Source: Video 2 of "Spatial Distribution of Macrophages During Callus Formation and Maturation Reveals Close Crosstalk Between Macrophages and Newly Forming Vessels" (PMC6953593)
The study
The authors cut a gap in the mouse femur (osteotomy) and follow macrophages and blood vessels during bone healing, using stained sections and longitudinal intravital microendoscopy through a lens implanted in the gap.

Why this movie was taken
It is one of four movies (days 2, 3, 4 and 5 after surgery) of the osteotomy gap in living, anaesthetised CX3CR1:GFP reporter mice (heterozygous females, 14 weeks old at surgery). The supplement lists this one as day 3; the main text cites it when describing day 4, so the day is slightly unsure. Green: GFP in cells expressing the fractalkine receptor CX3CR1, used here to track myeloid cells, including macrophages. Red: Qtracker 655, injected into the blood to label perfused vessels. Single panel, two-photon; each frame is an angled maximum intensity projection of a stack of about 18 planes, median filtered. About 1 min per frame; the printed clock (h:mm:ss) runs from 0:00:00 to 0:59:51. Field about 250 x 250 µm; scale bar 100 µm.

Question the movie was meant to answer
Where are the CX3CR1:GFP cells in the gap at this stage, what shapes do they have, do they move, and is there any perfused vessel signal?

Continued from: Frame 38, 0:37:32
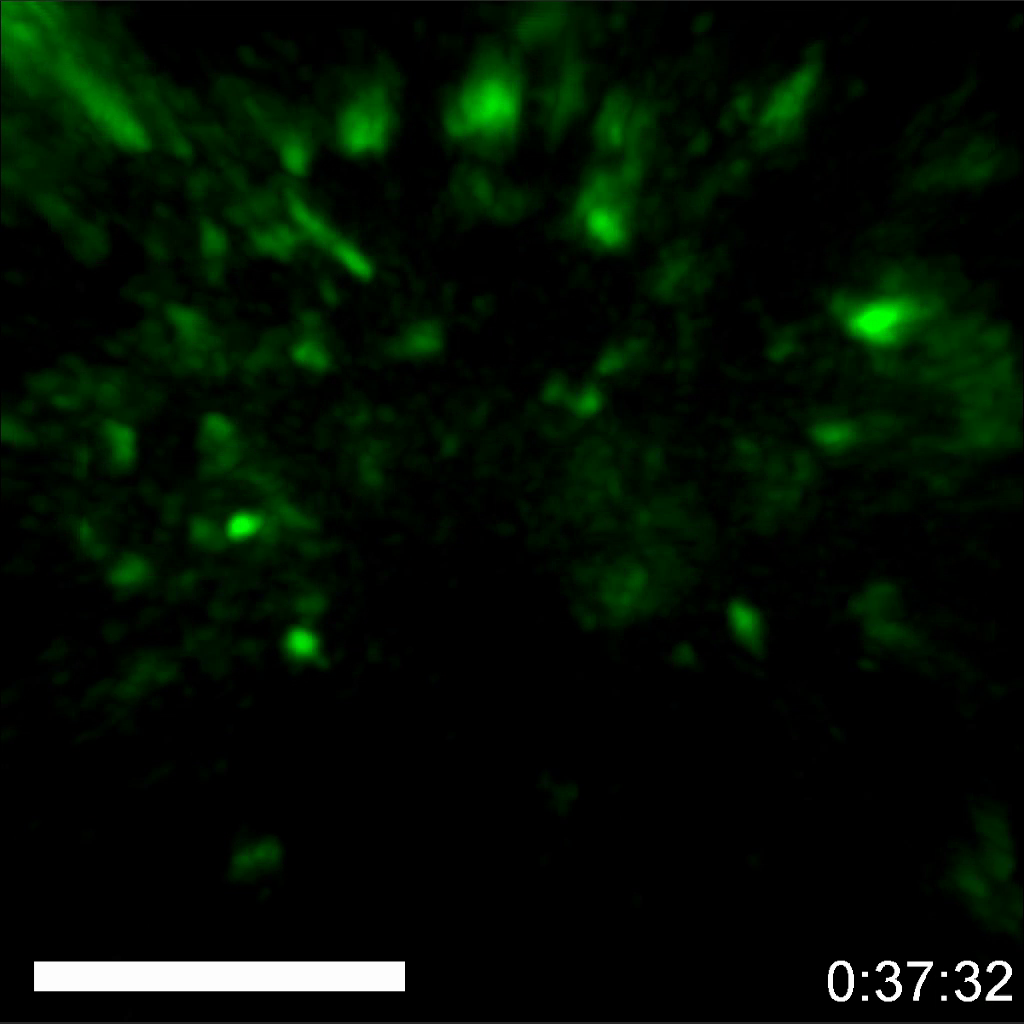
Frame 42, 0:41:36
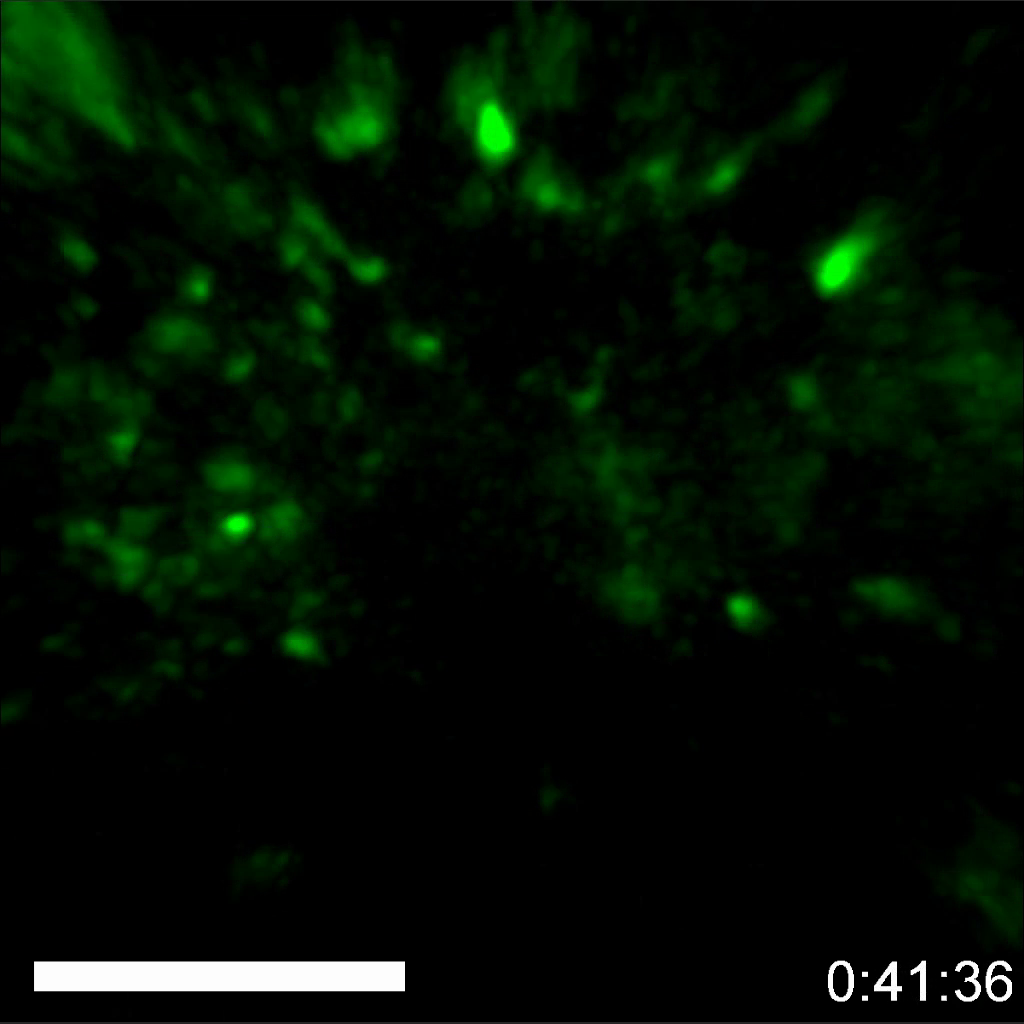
Several myeloid cells near the periphery now crawl at once, while others pivot or hold. The brightest peripheral cell resumes a run after its stall: it broadens and briefly shows two lobes, compacts by 0:39:34, then stretches with a tail-like extension outward. It ends about 18 µm away, mostly sideways rather than toward the centre. A neighbour shifts about 15 µm nearly in parallel, so a shared cue or local tissue movement is possible, although cells closer to the centre stay in place.

Another peripheral spindle advances roughly 25 µm inward, leaving a faint outward streak that may be its trailing rear or a second cell; lens distortion makes this distance uncertain. A third cell moves about 17 µm sideways and dims. These routes still do not converge.

The strand-like cell keeps its inner end anchored as its outline rebuilds, and a central neighbour swings its axis and returns. The body near the sparse edge draws in from an elongated to a compact shape and stays bright and in place, so a cell that recently came into view is holding there. No Qtracker signal appears.

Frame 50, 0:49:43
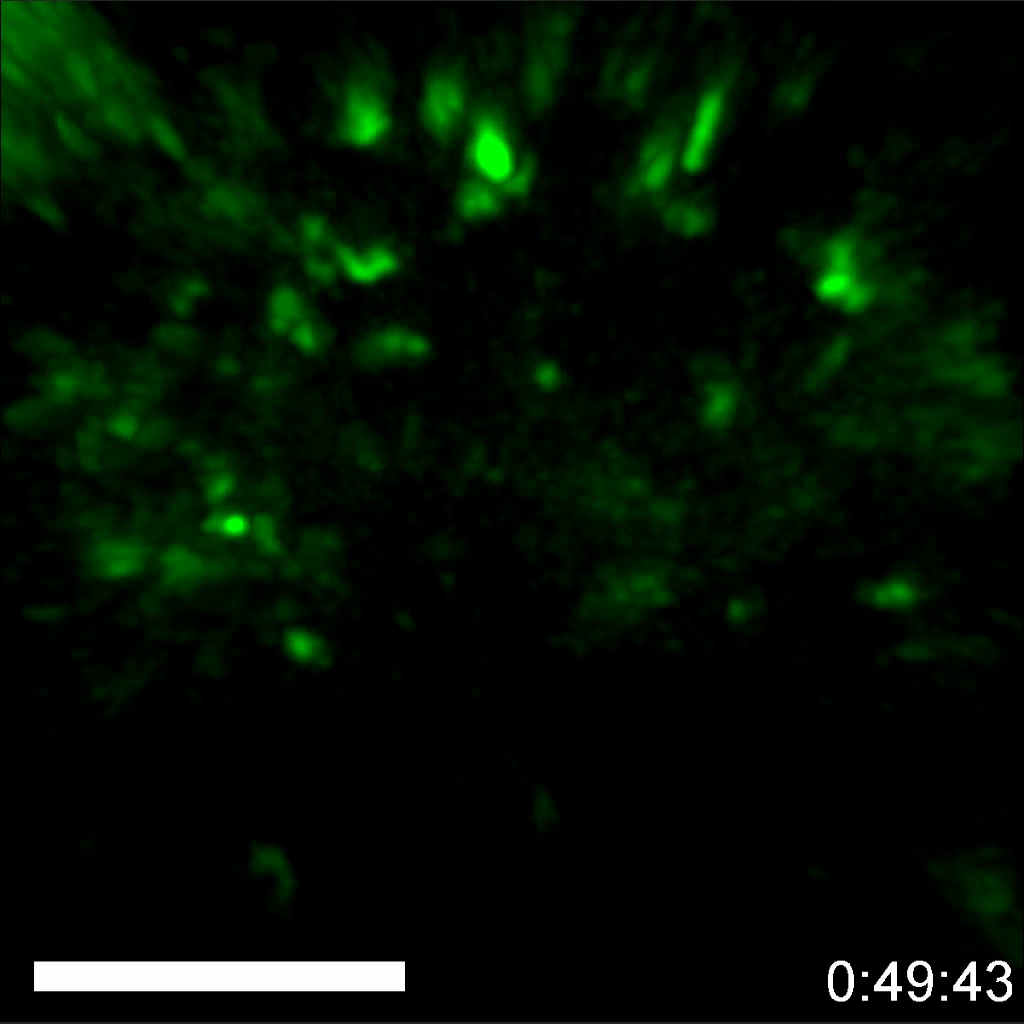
The myeloid cells return from crawling to local probing, with at least one close approach between neighbours. The peripheral cell with the outward tail stalls, travelling less than 10 µm in eight minutes; it broadens, compacts by 0:48:42, then splays into lobes, so its earlier run was a short bout rather than sustained migration. A dimmer cell draws alongside another bright peripheral cell and their outlines join by 0:46:40, leaving lobes on its inner side. This could be brief contact, overlap at different depths, or the bright cell's own protrusions.

A small forked cell near the centre curves, elongates, then rounds up about 10 µm away. The strand-like cell keeps its inner end anchored but replaces the straight strand with a hooked one, again suggesting protrusions built and withdrawn around an attachment. A peripheral spindle narrows into a rod, though lens distortion may exaggerate its length.

One compact cell fades while the brightest central cell stays fixed and bright, favouring departure from the imaged depth over bleaching. No Qtracker signal appears.

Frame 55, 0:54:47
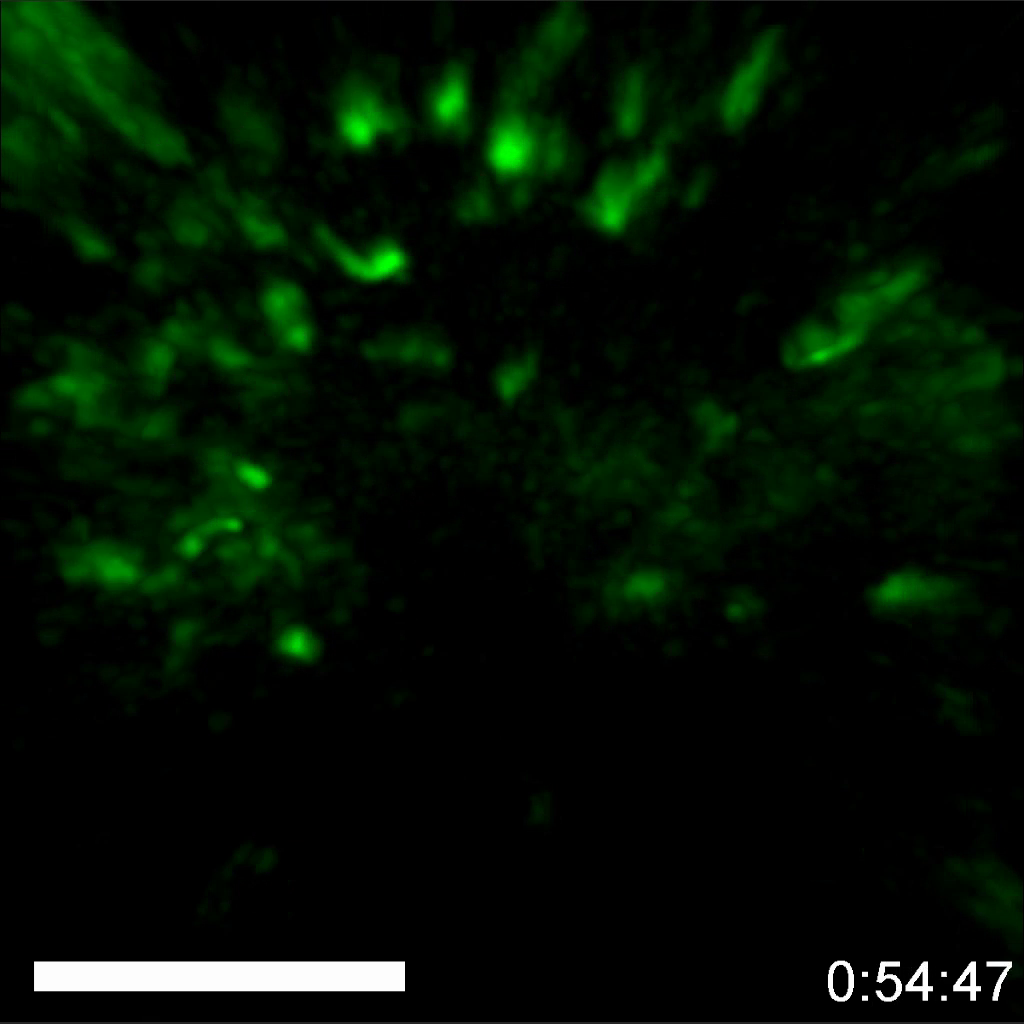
The gap's myeloid cells relocate again in short steps, and two close neighbours go opposite ways. One peripheral cell extends a process inward by 0:52:45. Its brightest part then shifts to that inner end, about 15 µm from where it began, consistent with an actin-driven front followed by the body. The rod-shaped cell beside it broadens and moves about 15 µm outward, which argues against a single inward pull at this spot.

The splayed peripheral cell resolves into two bright bodies by 0:52:45, then into one long outline reaching inward. A dim streak lay nearby at the start, so a second cell joining or overlapping fits as well as two lobes of one cell. A companion separates from another bright cell at 0:51:44, then closes in and dims, making adjacent cells likelier than lobes there.

A compact, long-fixed cell reaches out as a curved strand about 15 µm long, and by the end its far tip is as bright as its original body, as if the cell were starting to shift along the strand. The hooked cell remains anchored. No Qtracker signal appears.

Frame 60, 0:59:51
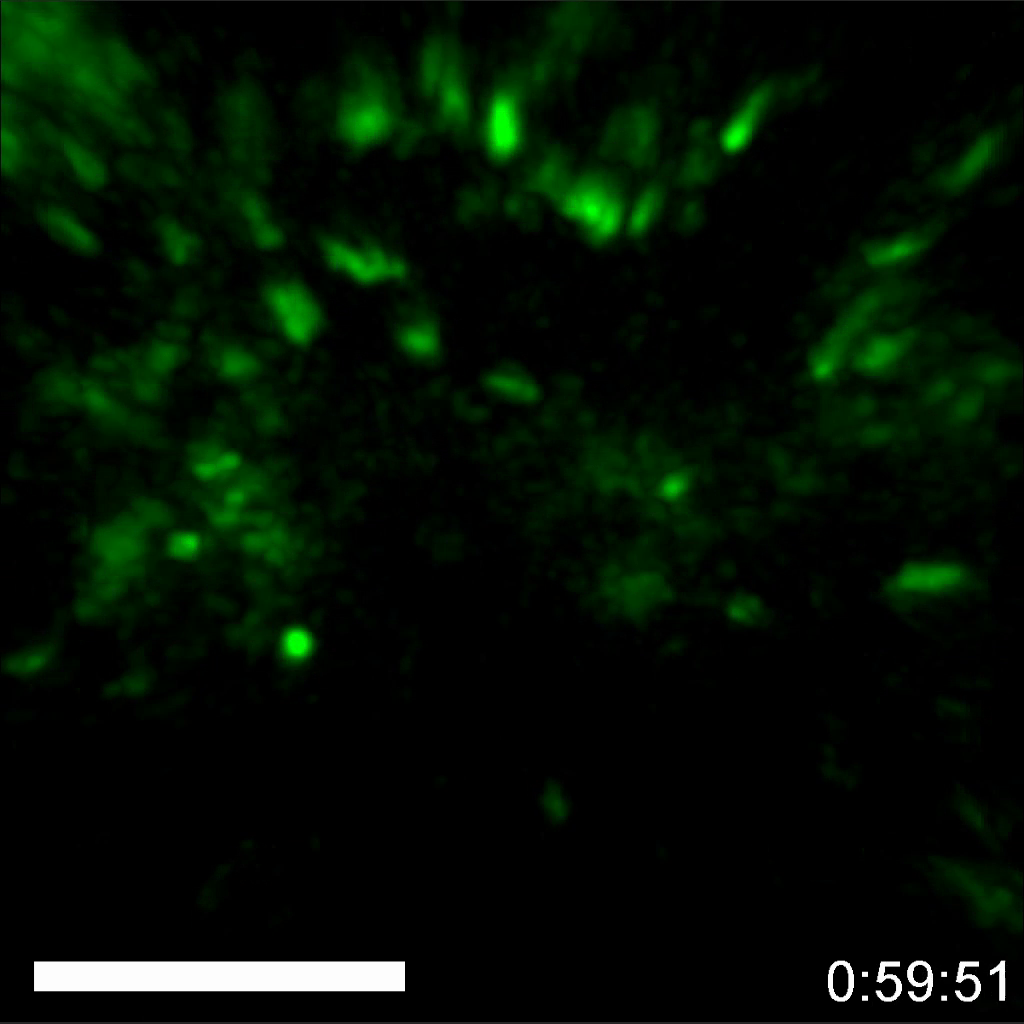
The gap's myeloid cells end the hour still reshaping and crawling, with no sign of settling. The curved strand draws into a compact body by 0:56:49, but at its far tip, about 12 µm from the old position: the long-fixed cell probably crawled by extending a front and pulling in its rear, unless a neighbour brightened there. So an anchored cell can start to move. A dim elongated central cell rounds up within a minute. The hooked cell becomes a thick, jagged body without leaving its attachment. Another cell travels about 20 µm inward and brightens, while one rounded cell stays fixed.

The brightest cell's companion closes on the next peripheral cell. Their outlines merge into a bright mass at 0:57:50, then partly separate, fitting brief contact or overlap. A long peripheral outline resolves into inner and outer bodies, favouring two adjacent cells there.

Overall, this supports anchored probing alongside short, poorly coordinated migration, though GFP cannot identify macrophage state. Qtracker never outlined a vessel while it was visible, so perfusion was undetected here; unperfused vessels, flow outside this volume, or flow after the tracer faded remain possible.

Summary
CX3CR1:GFP myeloid cells occupied the osteotomy gap from 0:00:00 as some twenty bright cells and nearly as many dimmer ones, many compact and about 10 µm across near the centre. Through the hour they combined two behaviours. Some stayed attached and built, moved and withdrew short protrusions, probably by actin remodelling; others crawled in short bouts. At least two cells moved by extending a process and reforming the body at its tip, about 10 µm on (by 0:05:04) and 12 µm on (by 0:56:49). One peripheral cell turned across its axis by 0:13:11. The brightest peripheral cell on that side, probably the same one, ran about 15 µm between 0:17:15 and 0:21:18, largely stalled, then ran about 18 µm before 0:41:36 and stalled again. Paths went inward, sideways and outward, which fits local searching better than one shared pull. Cells faded and appeared singly while neighbours stayed bright, suggesting traffic through the imaged depth. Clearing debris and signalling for repair are known macrophage roles in fracture gaps (PMC10777943), but neither was visible. Qtracker signal appeared near one corner at 0:02:02, peaked at 0:10:09, was gone by 0:19:17 and never traced a vessel.

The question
The movie answers this partly. CX3CR1:GFP cells lie singly or in loose groups across most of the field, with few in one marginal zone (0:00:00, 0:59:51). Central cells are mostly compact or short spindles, with some bent or lobed; peripheral elongation is uncertain because of lens distortion. They do move: protrusions change within minutes, some cells travel 15–25 µm (0:17:15–0:21:18, 0:37:32–0:41:36), and others stay anchored, at least for a time. One-minute sampling and depth exchange make some identities uncertain. No perfused vessel is evident; the corner signal has no tubular outline even at its 0:10:09 peak. Only roughly the first 18 minutes test this, because tracer is not detected afterwards, and in the study's later-day recordings tracer also fades from clearly outlined vessels within the hour. The movie alone cannot confirm the healing day, macrophage identity or absence of unperfused vessels.

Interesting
First, at least two central cells keep nearly the same place from 0:00:00 to 0:59:51 while altering their outlines and while neighbours crawl; another, fixed for over ten minutes, shifts 12 µm near the end. They could be maturing macrophages held by matrix, or cells busy engulfing debris. Confidence is high for their position, low for their state. Labelling fibrin and engulfed cargo, and blocking integrins, would test this.

Second, the sparse zone stays almost empty all hour, with only a few dim bodies, one of them near the same spot for much of it. It could be poorly penetrable clot, bone debris or a region lacking attractant, or simply shaded by the optics. Confidence is moderate that few cells are detected there, low on cause. Second-harmonic imaging, a uniform fluorescent reference and matched histology would help.

Third, Qtracker-channel signal in a GFP-rich corner swells about tenfold or more and vanishes within seventeen minutes, while GFP there changes little and the tissue does not drift. Spill-over from GFP is therefore unlikely; brief flow just outside the field, leakage or tracer-laden cells remain, and confidence in any is low. Recording before tracer injection, reinjecting, and imaging beyond the corner with an endothelial reporter would separate these.

